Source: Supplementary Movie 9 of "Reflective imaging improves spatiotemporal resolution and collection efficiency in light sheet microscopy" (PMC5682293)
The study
The authors place samples on mirrored coverslips, so that a light-sheet microscope collects direct and reflected views at the same time, then merge the views by computation (deconvolution). They try this on living cells and nematode embryos.

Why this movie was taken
It is one of the live single-cell examples. Jurkat T cells carry 3XEGFP-EMTB, which labels microtubules (bright in greyscale; no other marker). The mirrored coverslip is coated with anti-CD3 antibody, which activates T cells and stands in for an antigen-presenting cell, to imitate an immunological synapse. Filming began after the cells had spread. The four panels are single planes of the same cell at 0, 0.65, 1.95 and 4.16 µm depth from the coverslip, viewed from the coverslip. The paper places the base of the cell and the centrosome near the coverslip, and views the nucleus about 4 µm away. Deconvolved from two 1.1 NA views; one volume every 4 s, 100 volumes, clock in min:sec. Scale bar 5 µm.

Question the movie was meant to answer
How are microtubules arranged at different heights in a T cell on an activating surface, and what, if anything, changes at each height over several minutes?

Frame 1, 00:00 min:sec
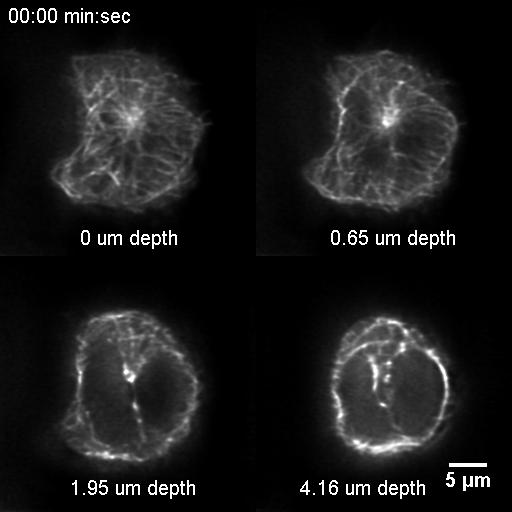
This Jurkat T cell has settled on anti-CD3, which engages its T-cell receptors as an antigen-presenting cell would. In T cells generally, receptor signalling recruits dynein to the contact, where it is thought to pull on microtubules and bring the centrosome there (PMC6608937), so that vesicle traffic and secretion can be directed at the target. EMTB binds along the microtubule lattice, so it reports where filaments lie and how densely they bundle, but not their polarity or growing tips. The movie asks how this array differs with height and whether it remodels after spreading.

The centrosome already appears docked: microtubules converge on one bright focus at 0 and 0.65 µm and fan toward the periphery, where some curve along the cell edge. The spread base is about 20 by 21 µm, against about 16 by 19 µm at 4.16 µm.

Higher up, the nucleus probably excludes microtubules from two large dark regions, pushing them into a thin shell beneath the cortex. Bright filaments also run between these regions: at 1.95 µm they meet in an apex directly over the centrosome, with a strand running on between the two regions, and at 4.16 µm they form thicker segments. I read this as a deeply cleft nucleus with microtubules in the groove, though two separate nuclei are possible without a DNA marker. One frame cannot show whether those filaments are deforming the nucleus or merely occupying an existing cleft.

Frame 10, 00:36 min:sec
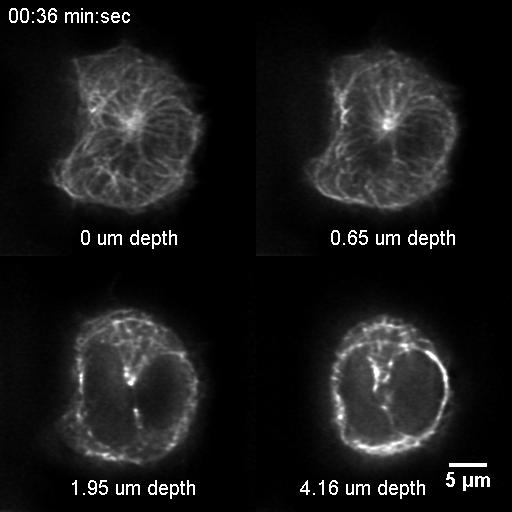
The T cell keeps its centrosome docked while remodelling the microtubules around it. Over 36 s the focus near the coverslip shifts by less than about 1 µm and the spread footprint barely changes, but individual filaments change course. At 0.65 µm, a kinked bundle above the centrosome gives way to several straighter spokes, and at 0 µm the coarse segments in the lower part of the contact become a finer, branching-looking mesh. Growth and shrinkage, motor-driven sliding and bending could all contribute; EMTB labels the whole lattice, and filaments can also leave a thin plane, so these views cannot separate them.

Higher up, change is more confined. The two dark compartments and the shell around them persist, as expected if the nucleus restricts where microtubules can go. Between them, the groove filaments rearrange: at 4.16 µm two roughly parallel rows draw into a Y-like junction, while the strand at 1.95 µm becomes less continuous. The groove itself neither opens nor deepens clearly, so there is still no evidence that these filaments are deforming the nucleus.

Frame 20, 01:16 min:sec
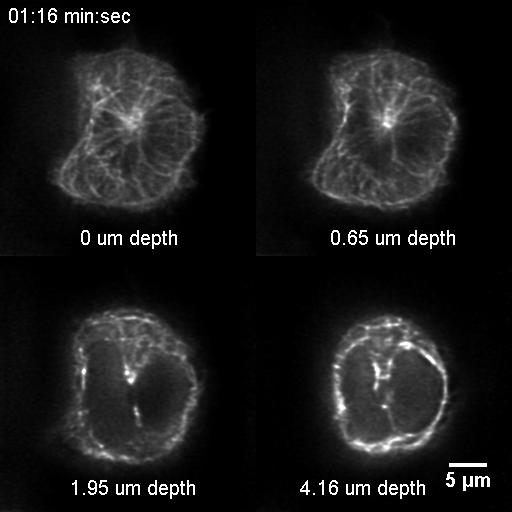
The T cell flattens one side of its nucleus while microtubules keep reorganizing locally. At 4.16 µm the bundle over the shoulder of the larger compartment thickens and straightens between about 00:56 and 01:16, partly separating from the outer shell, and the nuclear edge beneath it goes from a curve to a nearly straight facet while the shell outside stays rounded. A taut bundle pressing on the nucleus would do this, but so would a nucleus changing shape and letting the bundle follow; nothing here measures force. Gathering of neighbouring filaments or movement into the plane could explain the thickening.

The arc across the groove mouth becomes less continuous. The groove filaments now form an H-like, cross-bridged pattern, so the earlier Y-like junction was not the start of progressive zippering. The smaller compartment largely keeps its outline.

The docked centrosome barely moves over these 40 s. At 0 µm, the bright branching cluster in the lower contact disperses, and the array beside the centrosome resolves into more distinct radial filaments. At 0.65 µm, one filament runs from the focus toward the lower contact and curves away. A stable anchor with mobile filaments fits dynein or other cortical attachments balancing pull around the centrosome.

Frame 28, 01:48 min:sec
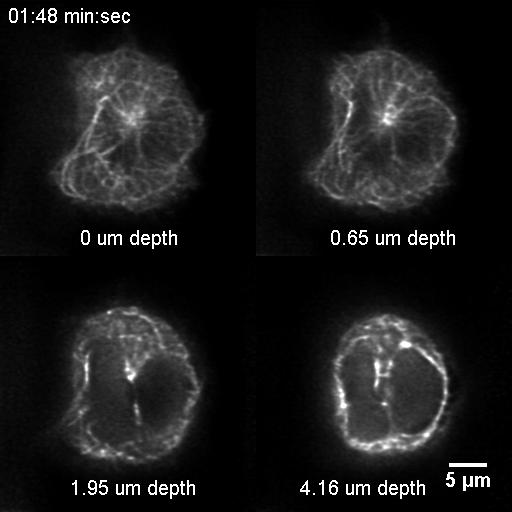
The T cell gathers microtubules along its concave side while the flattening of its nucleus reaches its limit. At 0 µm, scattered filaments there give way, mostly around 01:28 to 01:36, to long, nearly straight bundles running into the lower lobe, where they curve along its edge. A bright strand already lay along this side at 0.65 µm, so filaments may have descended into the contact plane; lateral sliding or new growth could also contribute. A patch between the centrosome and the lower contact becomes poorer in microtubules over the same half minute, beside a small loop that suggests some filaments are strongly bent.

At 4.16 µm the shoulder bundle narrows, leaving a bright spot at its groove end, and the larger compartment is flattest under it near 01:32 and still nearly straight at 01:48. The edge of the smaller compartment begins to move in, by roughly 0.5 µm, beside the shell on the concave side. The nucleus therefore changes shape beside bundles on both flanks, though this does not show that the bundles drive it. The microtubules in the groove are steadier: the H-like pattern and the lower strand at 1.95 µm persist, consistent with confinement between nuclear surfaces, and the double arc across the groove's lower mouth becomes more compact. The centrosome stays at the contact but shifts about half a micrometre away from the lower lobe.

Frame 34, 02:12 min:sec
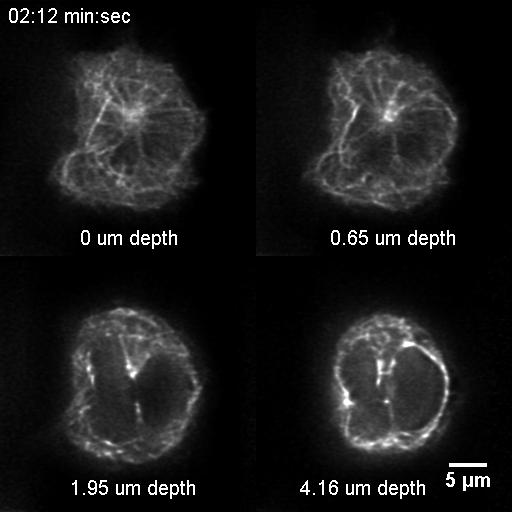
The T cell draws a microtubule bundle inward on its concave side, and a dent deepens in the smaller nuclear compartment beside it. At 0.65 µm the bundle shifts by about 0.5 to 0.7 µm toward the cell centre and kinks, and at 1.95 µm the matching strand moves inward and breaks into segments. At 4.16 µm a bright knot stands out from the shell, mostly by 02:00, then persists as the compartment narrows beside it. The cell margin on this side hardly moves, so the bundle has pulled away from the edge. That argues against contraction of the whole concave edge carrying bundle and nucleus inward, and fits bundles under tension or bending, though local pull from unlabelled actin could still contribute. The larger compartment, by contrast, partly bows out again under its shoulder bundle.

The centrosome remains at the contact but keeps sliding, about another half micrometre away from the lower lobe, and the nuclear groove moves the same way while the footprint barely shifts. The hub and nucleus therefore seem mechanically linked. At 1.95 µm a filament above the groove becomes a straighter, more continuous line to its apex, while the H-like pattern persists. At 0 µm the long bundles entering the lower lobe partly disperse, so that alignment was transient.

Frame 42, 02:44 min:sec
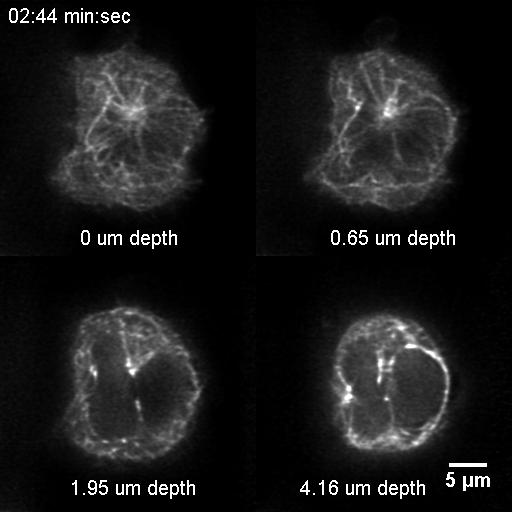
The T cell slides its centrosome and nucleus together while holding the dent in the smaller compartment. Since 00:36 the hub has moved about 1.6 µm away from the lower lobe, most of it after 01:30, and the groove filaments at 4.16 µm have moved about 1.1 µm in the same direction. The footprint moves only about 0.2 µm, so this is movement inside the cell. Unequal pull on microtubules at the contact could shift the hub and drag the attached nucleus, but pushing by the nucleus or cortex would look similar.

At 4.16 µm the knot stretches a little along the shell into paired bright spots, and the nuclear edge stays pinched beside it. Fainter filaments now splay between the knot and the cell margin, so the bright bundle lies well inside the edge. That keeps direct pressure by the microtubules plausible, though actin remains unseen. At 1.95 µm the broken strand gathers into one compact spot, probably the same bundle lower down.

The H-like groove pattern persists, and a filament now edges the larger compartment from the groove apex, making a V at 1.95 µm. At 0 µm the lower lobe's curved bundles give way to fine mesh. At 0.65 µm a thin protrusion on the cell edge opposite the lower lobe rounds into a faint bulge with few microtubules, probably a bleb, hinting at cortical contractility.

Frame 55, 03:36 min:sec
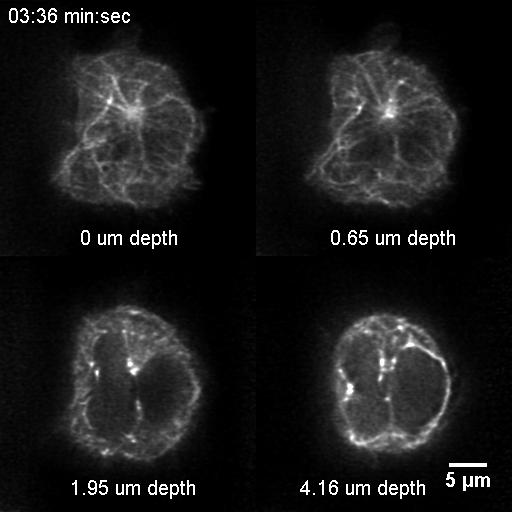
The T cell flattens the larger part of its nucleus again, and again a microtubule bundle runs over the facet. At 4.16 µm the bundle over that compartment's shoulder changes from a smooth curve to a nearly straight segment, and from about 03:12 its groove end sprouts a strand toward the upper shell. The nuclear edge beneath flattens, less deeply than at 01:32, while the rounded outer shell stays separate. Recurrence under the same bundle strengthens the link between the two, perhaps as motors pull it taut, though force is unmeasured. On the other flank the knot is pressed slightly farther in, and at 1.95 µm the smaller compartment now looks waisted. At the groove's lower mouth, looser arcs merge into a cusp pointing inward.

The centrosome's slide has stopped, after about 1.7 µm in all. At the coverslip, long bundles return along the concave side and into the lower lobe, and an arc runs from the centrosome around the opposite edge. A similar arc was already bright at 0.65 µm, so filaments may have settled into the contact plane, although a slight change in the level being sampled would look the same. The probable bleb persists.

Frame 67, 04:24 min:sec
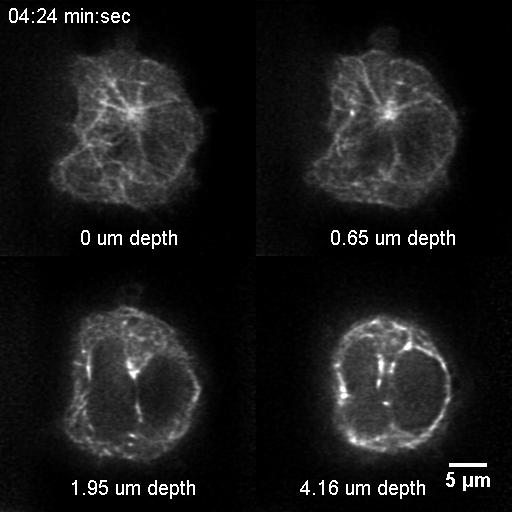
The T cell's nuclear dent is relaxing as the microtubule bundle beside it straightens, so the earlier hold was temporary. At 4.16 µm the knot holds until about 03:50, then shifts outward by nearly 1 µm and lengthens into a straighter rod. At 1.95 µm the two spots become a straight strand farther out, and the nuclear waist smooths; the kink at 0.65 µm also moves outward. The cell margin at 4.16 µm barely moves, so the edge is not simply expanding. The nuclear groove slides back toward the lower lobe by about 0.6 µm in the same interval, while the centrosome stays near its displaced position. Release of bundle pressure, elastic recoil of the nucleus, or a shift of the whole nucleus could all contribute; motors and attachments are not labelled.

The second flattening of the larger compartment eases slightly, while its bundle gains a firm link to the upper shell. In the groove, the H's cross-bridge fades into two separate rows, and the strand at 1.95 µm becomes continuous from the apex. The cusp broadens again. Near the coverslip, the concave-side bundles and opposite arc dim around the docked centrosome, while the probable bleb gains a clearer round outline.

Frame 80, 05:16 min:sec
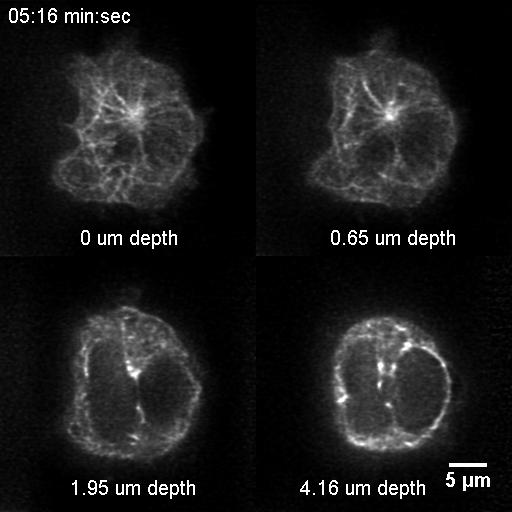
The T cell's nucleus keeps rounding up as the microtubule bundles against it loosen, so the second flattening has also proved reversible. At 4.16 µm the bundle over the larger compartment's shoulder bows back into a smooth curve, though its bright groove end holds. Beside the smaller compartment, the rod shortens and dims to a small knot with a shallow notch, while the strand at 1.95 µm lengthens along a smooth nuclear edge. Recovery where bundles slacken fits an elastic nucleus under local load, but neither tension nor stiffness is measured.

In the groove, the two rows shorten and their cross-bridge returns by about 04:48, so the H is a recurring arrangement. At 1.95 µm a nearly straight filament now links the upper cell edge to the groove apex.

Near the coverslip the centrosome stays docked. The kinked concave-side bundle at 0.65 µm straightens, and loops and branching mesh replace straighter filaments in the lower contact. The probable bleb is still there, more evenly filled at 0.65 µm and ring-like at 1.95 µm. It has lasted more than two minutes, so it is not a bleb that swells and retracts quickly.

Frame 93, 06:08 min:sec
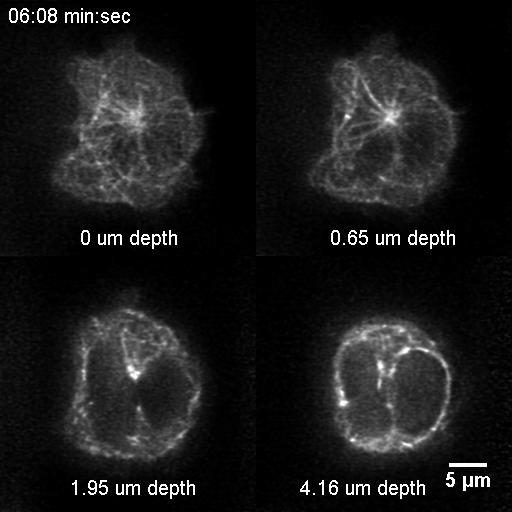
The T cell's larger nuclear compartment has settled into a smooth, rounded outline, so the relaxation after the second flattening is holding. At 4.16 µm its shoulder bundle now curves evenly into the groove, its groove end dims, and a faint strand to the upper shell, clearest near 05:44, does not last. Beside the smaller compartment the knot remains in place with only a shallow notch, so a bright bundle need not deeply indent the nucleus; tension or attachment may matter more, though neither is visible. The groove's cross-bridge weakens again, and a thin filament line connects its lower part to the shell. At 1.95 µm the strand below the apex breaks up.

Around the docked centrosome, loops and coarse bundles at 0 µm soften into fine mesh while several spokes sharpen toward the concave side at 0.65 µm. Filaments may have lifted slightly or been replaced. Noise is rising while overall brightness is held level, so fine mesh is now harder to read and small brightness differences between times mean little; the change in where the spokes lie is the firmer evidence. The probable bleb persists.

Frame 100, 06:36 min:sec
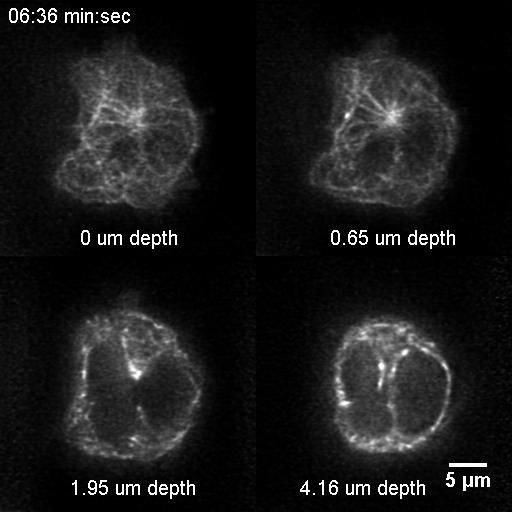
The T cell's microtubule bundle over the larger nuclear compartment breaks from its groove end and re-routes toward the upper shell. At 4.16 µm, from about 06:20, a gap opens beside the bright groove end, and the rest of the bundle becomes a straighter slant joining a strand in the shell. With the bundle no longer lining the top of the compartment, the nuclear edge there is poorly marked; it may be flattening again, but the remaining outline changes little. This shows that bundles beside the nucleus change connections within tens of seconds, which could change the load on it. The groove's cross-bridge is lost, leaving two separate rows, one lining the larger compartment. Beside the smaller compartment the knot becomes a short inward-pointing spike, but the notch barely deepens.

Near the coverslip, the centrosome's spokes toward the concave side sharpen at 0 µm while the long spoke at 0.65 µm dims, so some filaments may have settled back into the contact plane. Rounded arcs still frame filament-poor areas beside the centrosome, possibly where the nucleus bears down. The hub stays at the contact but shifts nearly half a micrometre, mainly toward the larger compartment. Over the whole movie it has wandered by up to about 1.7 µm while the array and the nuclear outline remodel.

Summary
The T cell keeps its centrosome at the anti-CD3 contact as a hub, but the hub wanders within the contact while the surrounding microtubules and nuclear outline keep changing. EMTB shows filaments radiating from the hub near the coverslip. Higher up, they are confined to a thin shell and to a groove between two dark compartments, probably lobes of one nucleus. From 00:36 to about 03:15 the hub slides about 1.7 µm away from the lower lobe, and the groove moves about 1.1 µm with it, while the footprint hardly shifts. The groove then returns and the hub goes only part of the way back.

Long bundles gather along the concave side by 01:48, disperse by 02:12 and return by 03:36. The larger compartment flattens under a straightened bundle between about 01:12 and 02:00, rounds up, flattens more weakly by 03:36 and is round again by 05:16. A bundle moving inward from a nearly stationary cell edge coincides with a dent in the smaller compartment, which deepens until about 03:45 and relaxes by 04:24. Groove filaments repeatedly join and separate. Motors or attachments probably load and release these bundles against an elastic nucleus, but force, actin and motors are unseen.

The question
The movie answers the arrangement clearly and the changes partly. At 0 and 0.65 µm, microtubules radiate from the docked centrosome, with curved bundles and mesh toward the edge (00:00, 01:48). At 1.95 µm, filaments converge on the groove apex, directly over the centrosome. At 4.16 µm, they form a perinuclear shell and groove rows.

Filaments near the contact reorganize within tens of seconds. Higher up, the layout persists, but bundles shift with nuclear shape (flattened at 01:32 and 03:36, dented at 02:44, relaxed by 05:16), and one bundle re-routes at the end (06:36). A bulge with few microtubules rounds up by 02:44 and lasts. The movie cannot separate growth, sliding and movement between planes, or show that microtubules cause the dents. Noise rises while brightness is held level, so small late brightness changes are weak evidence. It covers one cell, after spreading and centrosome docking.

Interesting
1. Nuclear dents form and relax beside microtubule bundles, suggesting local, reversible loading. I am fairly confident of the association, much less of the cause; the cell edge stays put beside the dent, which argues against simple inward movement of that edge, but the knot persists beside only a shallow notch at 06:08. Label DNA, lamin and actin, then cut bundles by laser or inhibit dynein or myosin separately: rapid recoil after cutting would support microtubule load.

2. The groove lies directly over the centrosome, keeps microtubules throughout and moves with the hub as it slides, so an indented nucleus may help seat the centrosome, or docking may deepen the groove. The alignment and shared movement are clear, the function a guess. In leukaemic HL-60 cells made to differentiate, disrupting microtubules prevents the nucleus from becoming lobed (PMC516025), so microtubules can matter for lobing, over days rather than minutes. Compare resting cells and follow cells from first contact with DNA and centrosome markers.

3. Rounded, filament-poor areas beside the centrosome become distinct at 0 µm between 01:16 and 02:12, as the hub begins to slide, and remain. The nucleus may be settling toward the contact, which could restrict vesicle access. Confidence is low, since filament loss or a small shift of the sampled plane could look similar. Measure nuclear height with a DNA or nuclear-envelope marker and track granules near the contact.

